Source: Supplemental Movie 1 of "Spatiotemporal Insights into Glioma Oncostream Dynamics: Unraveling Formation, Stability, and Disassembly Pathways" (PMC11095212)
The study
The authors culture mouse glioma cells on laminin-coated glass-bottom dishes as a model of oncostreams, their name for bundles of aligned, spindle-like cells found in gliomas. They film the cells under different culture conditions and drug treatments and track their movement.

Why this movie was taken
It is the low-density half of a seeding-density comparison (1 × 10^5 cells here; the companion movie uses 2 × 10^5). The cells are untreated NPA cells (NRAS-G12V, p53 knockdown, ATRX knockdown) from a genetically engineered mouse glioma. Green is GFP carried by the tumour cells. Single-panel confocal time-lapse with a 20X lens, begun after about 18 h of incubation and stated to last 24 h. The methods give a field of about 1190 × 1190 µm and 5 min intervals, but the file has 150 frames, so the interval per frame is unsure. No clock or scale bar is visible in the two frames checked. Identification rests on the file caption; the frames carry no label.

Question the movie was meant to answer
How do glioma cells seeded at this density move and arrange themselves over time?

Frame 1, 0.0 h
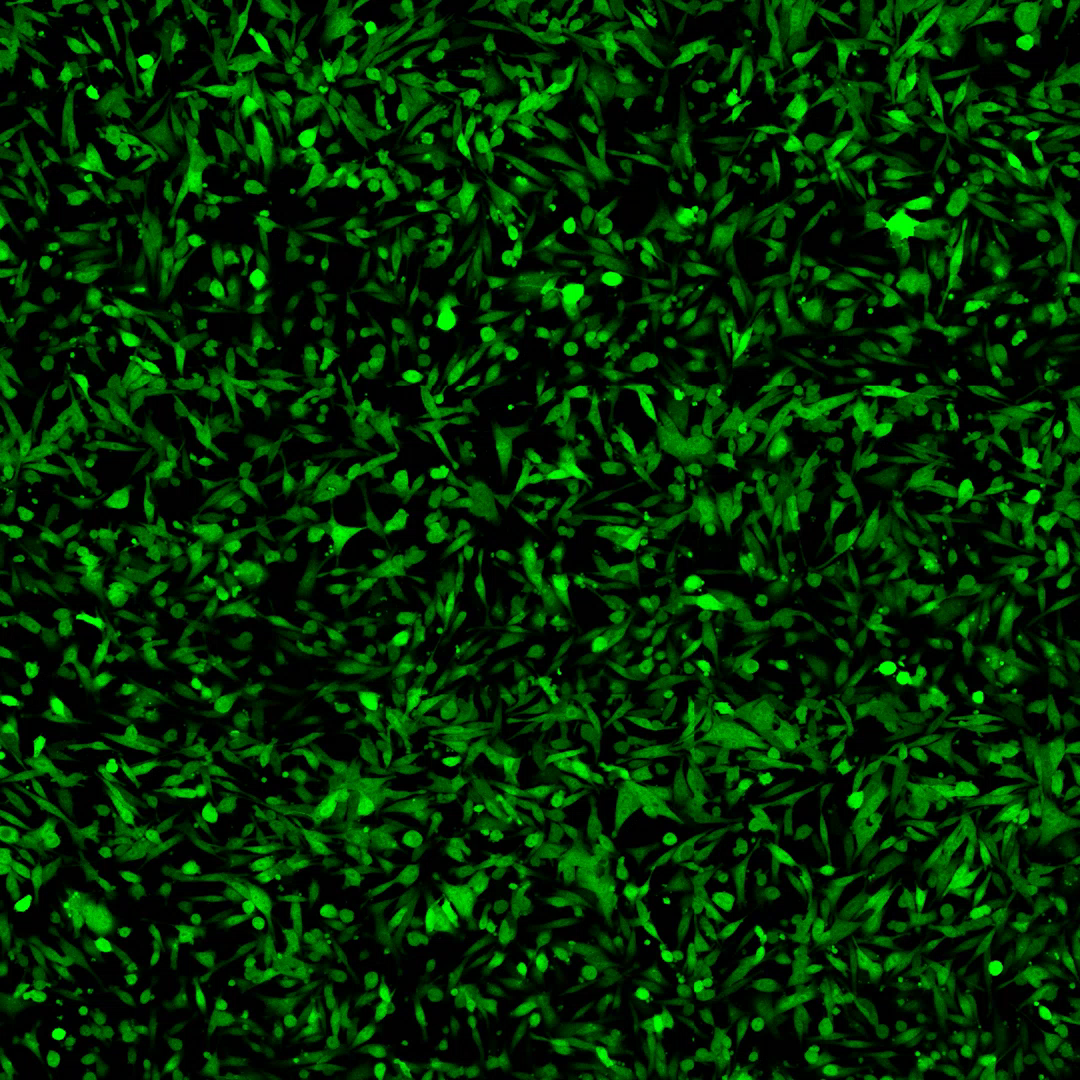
These mouse glioma cells have attached to laminin, spread, and mostly polarised into spindles, but they have not yet organised into long streams. In cells like these, integrins grip laminin while actin protrusion at the front and myosin contraction at the rear drive crawling. NRAS-G12V signalling generally favours growth and motility, and p53 knockdown weakens the brakes on division. Elongated cells that collide tend to turn parallel, because a neighbour's flank blocks sideways movement. Repeated over many contacts, this can build aligned bundles without an external guide. The movie tests how far that goes at this seeding density.

After about 18 h in culture, the GFP-filled cells already touch many neighbours, though cell-free gaps remain, so they have both contact and room to move. Neighbouring spindles share an axis in small patches only a few cells wide, and that axis changes from patch to patch: local order without a common direction. Among them sit compact, bright round cells, which could be dividing, loosely attached or dying; thickness alone would brighten them. A few very large, spread cells may be polyploid, plausible with p53 depleted, but GFP does not reveal DNA content. Small fluorescent fragments suggest some cell death. Direction and speed of migration cannot be read from one frame.

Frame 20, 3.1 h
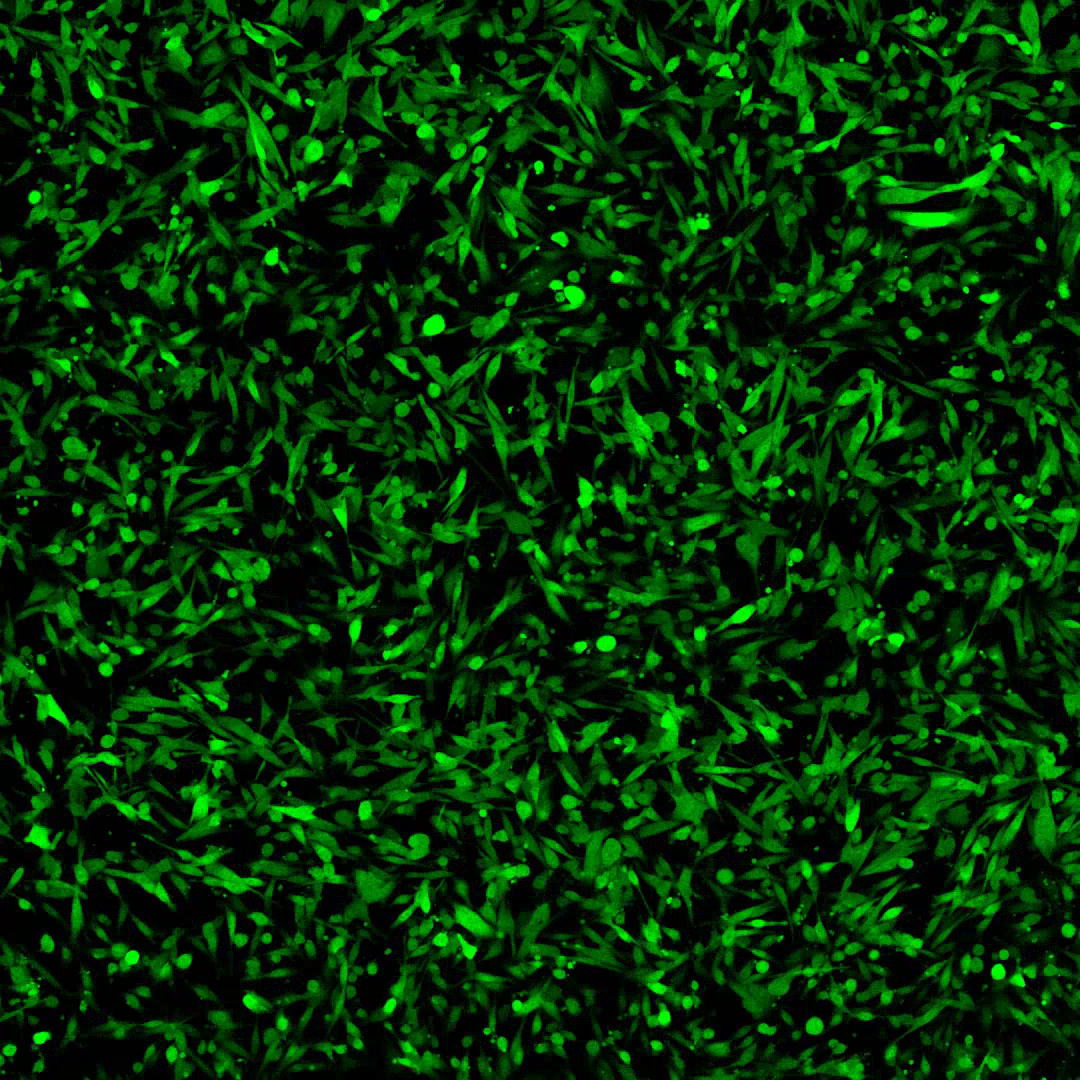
The cells are speeding up as they change shape and partners, and this crawling turns over local alignment without building longer streams. Displacement between frames grows by about half between 0 and 3.1 h, if the frame interval is constant, and GFP-free gaps narrow only slightly. In one patch, spindles lying nearly side to side were replaced by a steep, fan-like array within about 1.5 h, and that axis then held. Neighbours' flanks probably steer each newcomer, although turning and replacement by other cells look alike here. Patches remain a few cells wide.

One very bright, multi-armed cell first curves an arm around a dimmer neighbour, then draws it back; by 2-3 h the two lie side by side as long parallel bands. Their unequal GFP shows two cells, packed flank to flank, probably each stretched by actin-driven extension anchored through laminin-bound integrins.

Another bright cell, probably the same one throughout, went from elongated to compact and back to a spindle on a new axis, without evident division and with little net travel. Rounded cells may therefore also be pausing to repolarise, besides dividing or dying.

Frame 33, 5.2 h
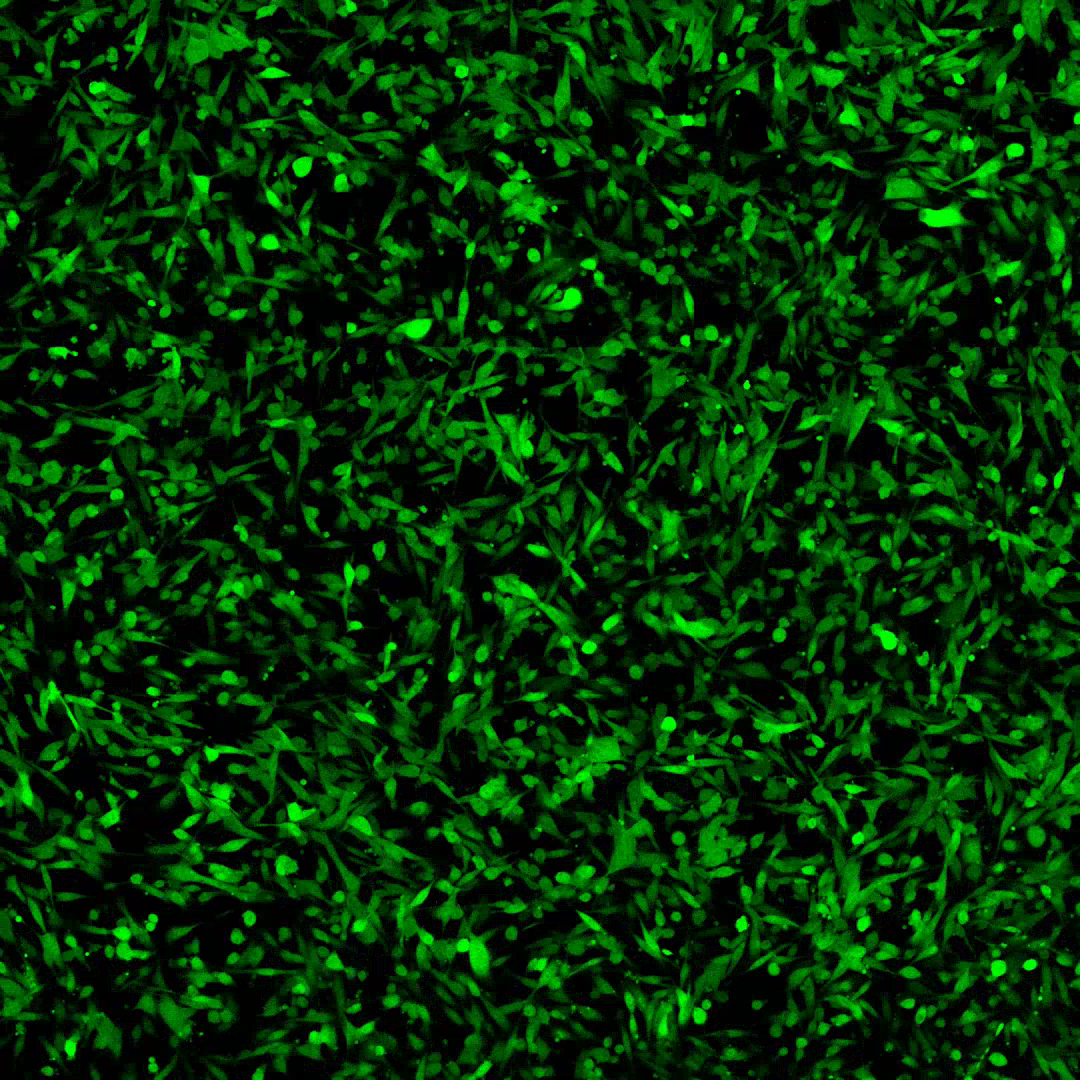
The cells keep crawling and exchanging neighbours, and shared orientation is starting to fall: aligned patches about 100 µm wide cover roughly a third less of the field at 4.8-5.2 h than at 3 h. Steep spindles persist in a narrow patch just beyond the field's centre. Below it, spindles that briefly lay side to side around 4.5 h gave way to a more mixed arrangement of broad and elongated cells. Contact probably turns cells parallel locally, while crawling and shape change break the groups up before they join into a stream. Gaps remain, so confinement is incomplete.

The two parallel bright bands have parted: the dimmer cell pulls away, and by 5.2 h the brighter one is a short, thick body. Its retraction probably combined actomyosin contraction with release of integrin contacts. The bright spindle near the centre bunched up, then stretched into a curved shape while its body shifted steadily, fitting repolarisation during migration. Two other bright, bulky cells barely travelled, so motility differs between cells.

Near the lower-right edge, a spindle that had rounded up becomes two equal, touching round cells at 3.2 h, which then move apart. This is the clearest division so far, after about half an hour of rounding.

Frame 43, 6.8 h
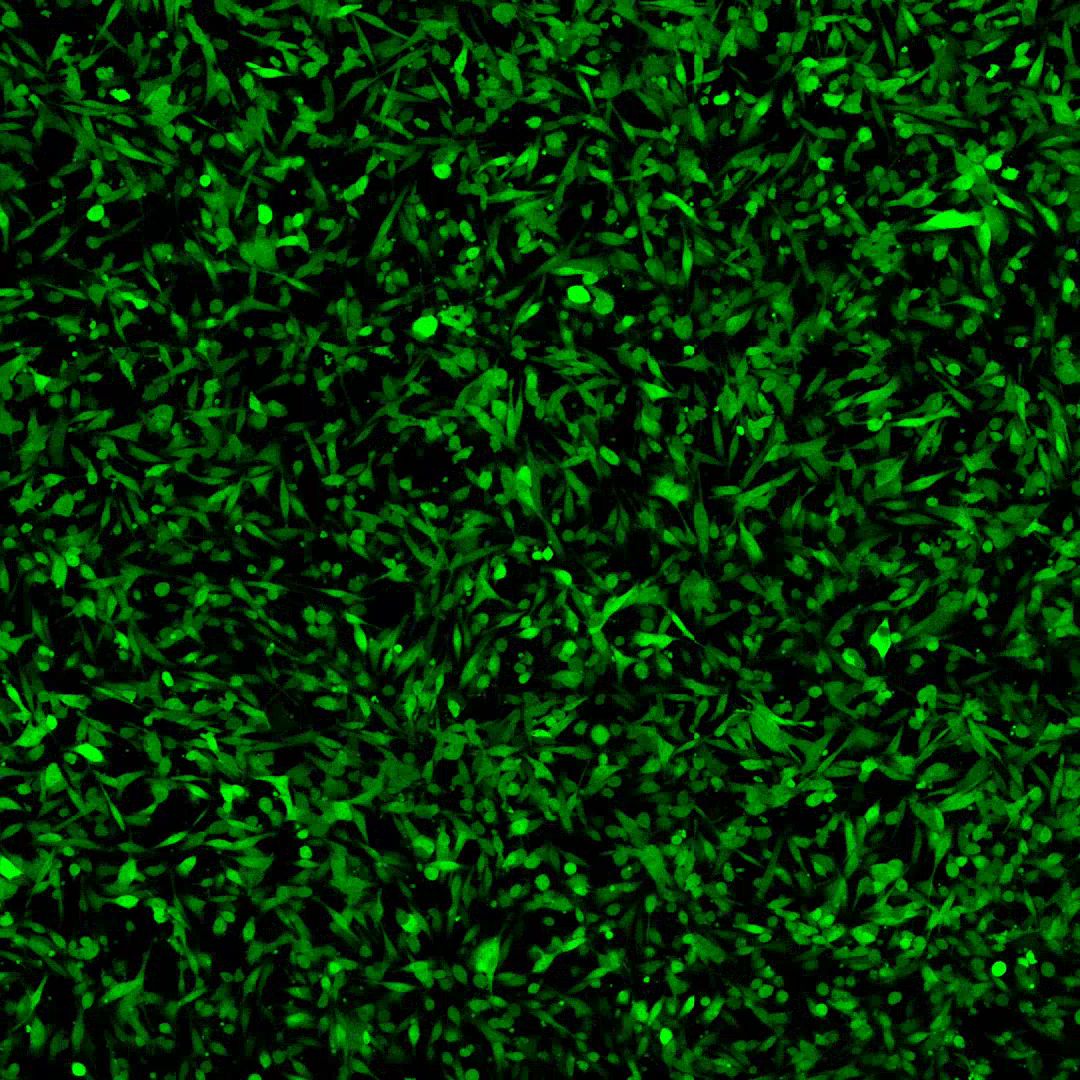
The cells keep remodelling faster than they build lasting order, and the aligned area goes on shrinking, while gaps persist. Just below the centre, a long diagonal spindle present at 5.5-6.0 h gives way by 6.8 h to a branched arrangement where elongated cells meet at steep angles. Contact here has not produced parallel packing, so collision alone does not guarantee alignment.

Nearby, a bright cell rounds up by 6.1 h, stays round for about 40 min and is replaced by two equal, touching round bodies at 6.8 h. This is probably a division. In mitosis, cortical actomyosin and osmotic pressure round the cell before cytokinesis; the even split favours that over fragmentation, though no DNA marker confirms it. Another bright cell, further toward the side, rounds up, then sends out pointed arms while staying in place, supporting rounding followed by respreading without division. The shortened bright band tapers into a spindle again, so its retraction was reversible, while the two bulky bright cells become rounder and barely travel.

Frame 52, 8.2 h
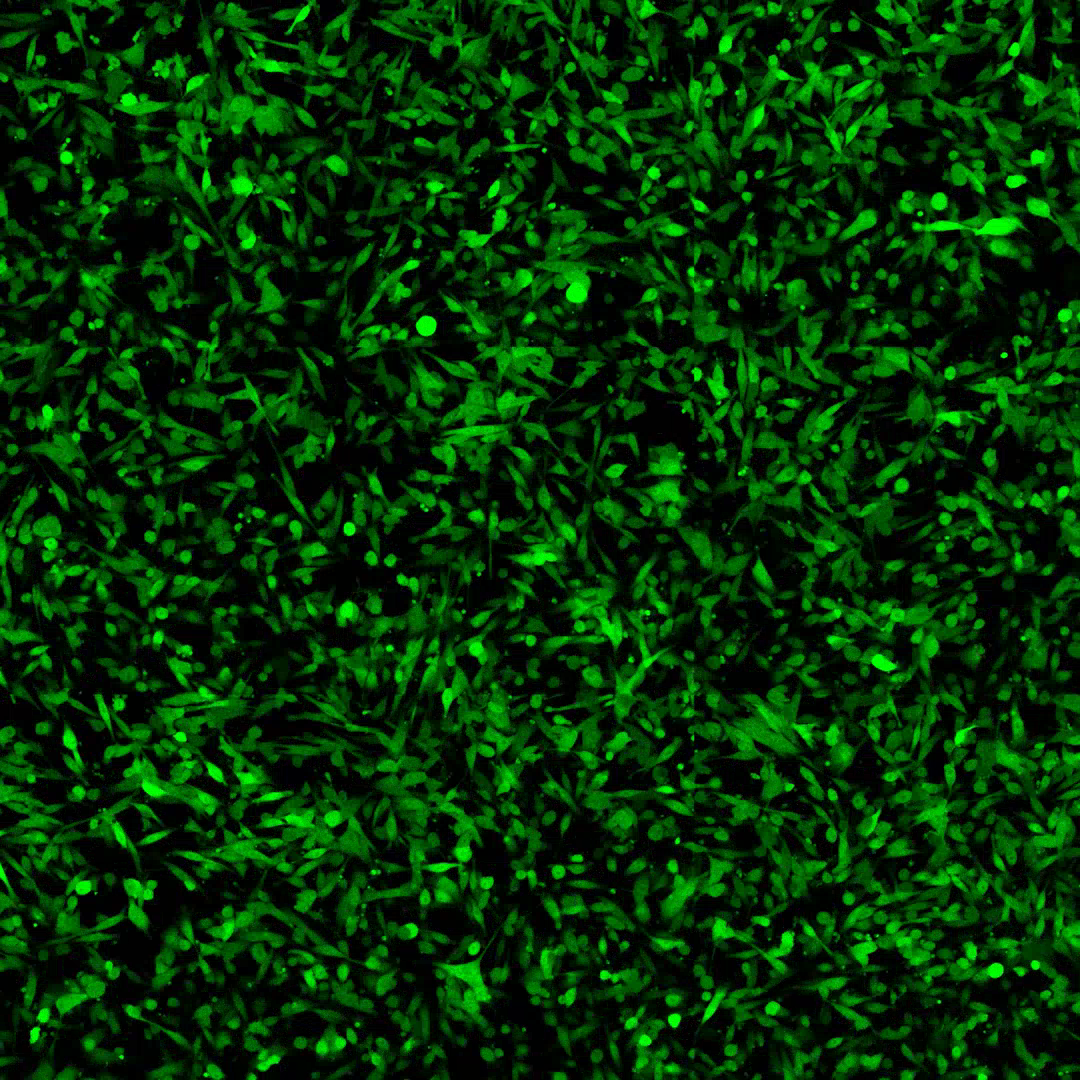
The cells still trade alignment for movement, so local order keeps shifting without becoming a continuous stream. Just below centre, the branched group breaks up by 7.2 h, passes through a steep arrangement and ends as diagonal, forked cells at 8.2 h. Toward the lower left, shallow-angled spindles abut a steeper patch; if contact guides them, such mismatched borders probably limit how far alignment spreads.

Near the upper-right edge, the bright tapered band's cell body advances while a thin process stretches out behind it. That suggests polarised migration with slow release of rear integrin contacts, although the process could belong to a neighbour.

The multi-armed bright cell draws in its arms by about 7.1 h and then stays a compact, pointed oval: repolarisation with little travel. The two bulky bright cells round further, without visible division; mitotic rounding, weakened adhesion or early death all remain possible. Of the small touching pair, one body stays bright and compact while its partner becomes irregular and hard to separate from neighbours after about 7.2 h, so the fate of the two probable daughters is unknown.

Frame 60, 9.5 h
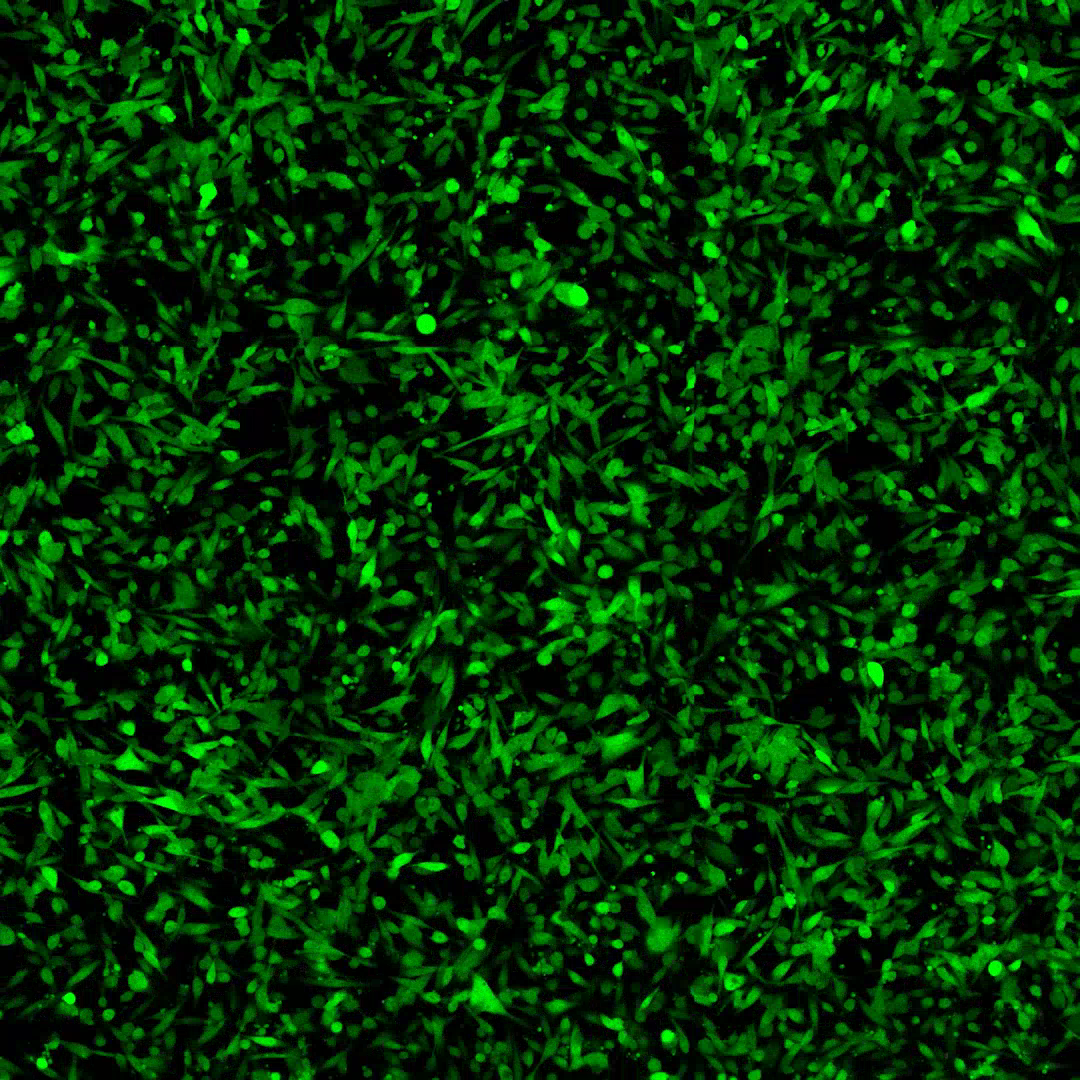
The cells have loosened, but not erased, one of their better-ordered patches. Toward the lower left, the shallow-angled spindles still curve alongside one another at 8.7 h, then thin out by 9.0-9.2 h, when local alignment drops by nearly half. By 9.5 h shorter cells at other angles are mixed in, yet the remaining spindles keep the same shallow axis. Without a lasting shared direction of travel or tight confinement, continued crawling probably pulls neighbours apart, while those left may still orient newcomers.

Near the upper-right edge, the bright migrating cell loses its long trailing process between 8.4 and 8.7 h, as its body keeps advancing toward the edge. It then compacts and re-elongates diagonally by 9.5 h. This supports stretch-then-release of the rear, probably through myosin contraction and integrin detachment.

The bulky bright cells now diverge: one remains round and stationary, while the other becomes oval from about 9.0 h, perhaps respreading or overlapping a neighbour. Neither visibly divides. The former multi-armed cell stays compact for most of the interval, turning more than it travels.

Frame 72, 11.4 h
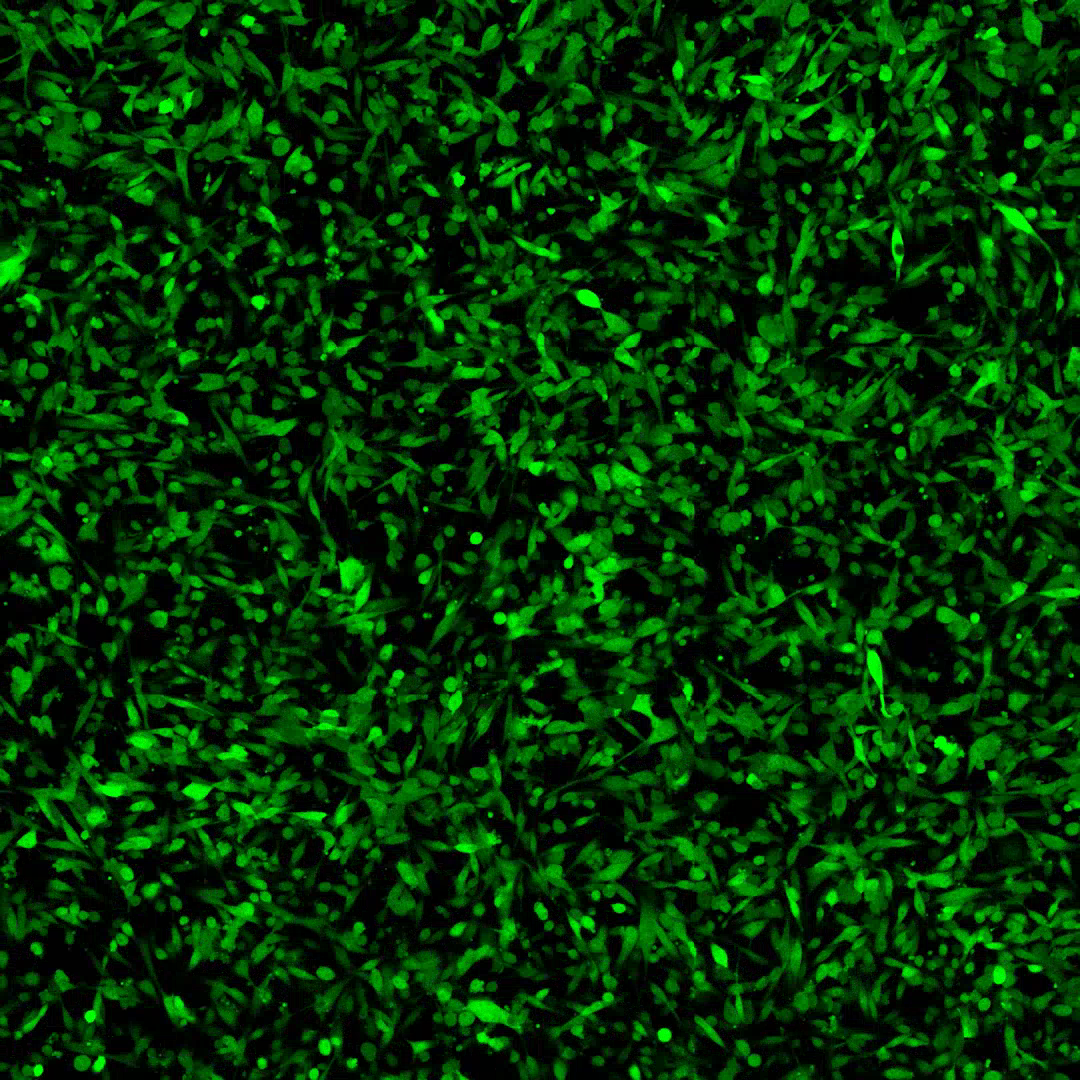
The cells are alternating between compact and stretched states while some divide, and neither process produces a stream. Below and left of centre, steep spindles side by side at 9.8 h give way to mixed angles by 10.5-11.1 h, and a small steep group is present again at 11.4 h. Local order can therefore re-form, though perhaps from different cells.

The round bulky cell, which had stayed round for about 2 h, breaks up at 10.1 h into one large and at least two smaller compact bodies. Two of them stay together, and one stretches by 11.4 h, which favours an abnormal, multipolar division over death; loss of p53 function makes multipolar mitosis commoner in other polyploid cells [PMC3208627]. Toward the upper left, a dimmer round cell splits at 9.8 h into two equal round cells, an ordinary division.

The former multi-armed cell stays compact until about 10.8 h, then tapers and trails a long process by 11.4 h, so its pause ended in repolarisation. The bright cell near the upper-right edge stops advancing and extends a new process toward the edge. It probably switched polarity. The oval bulky cell becomes a pointed spindle touching a dimmer neighbour; their unequal GFP argues against sister cells.

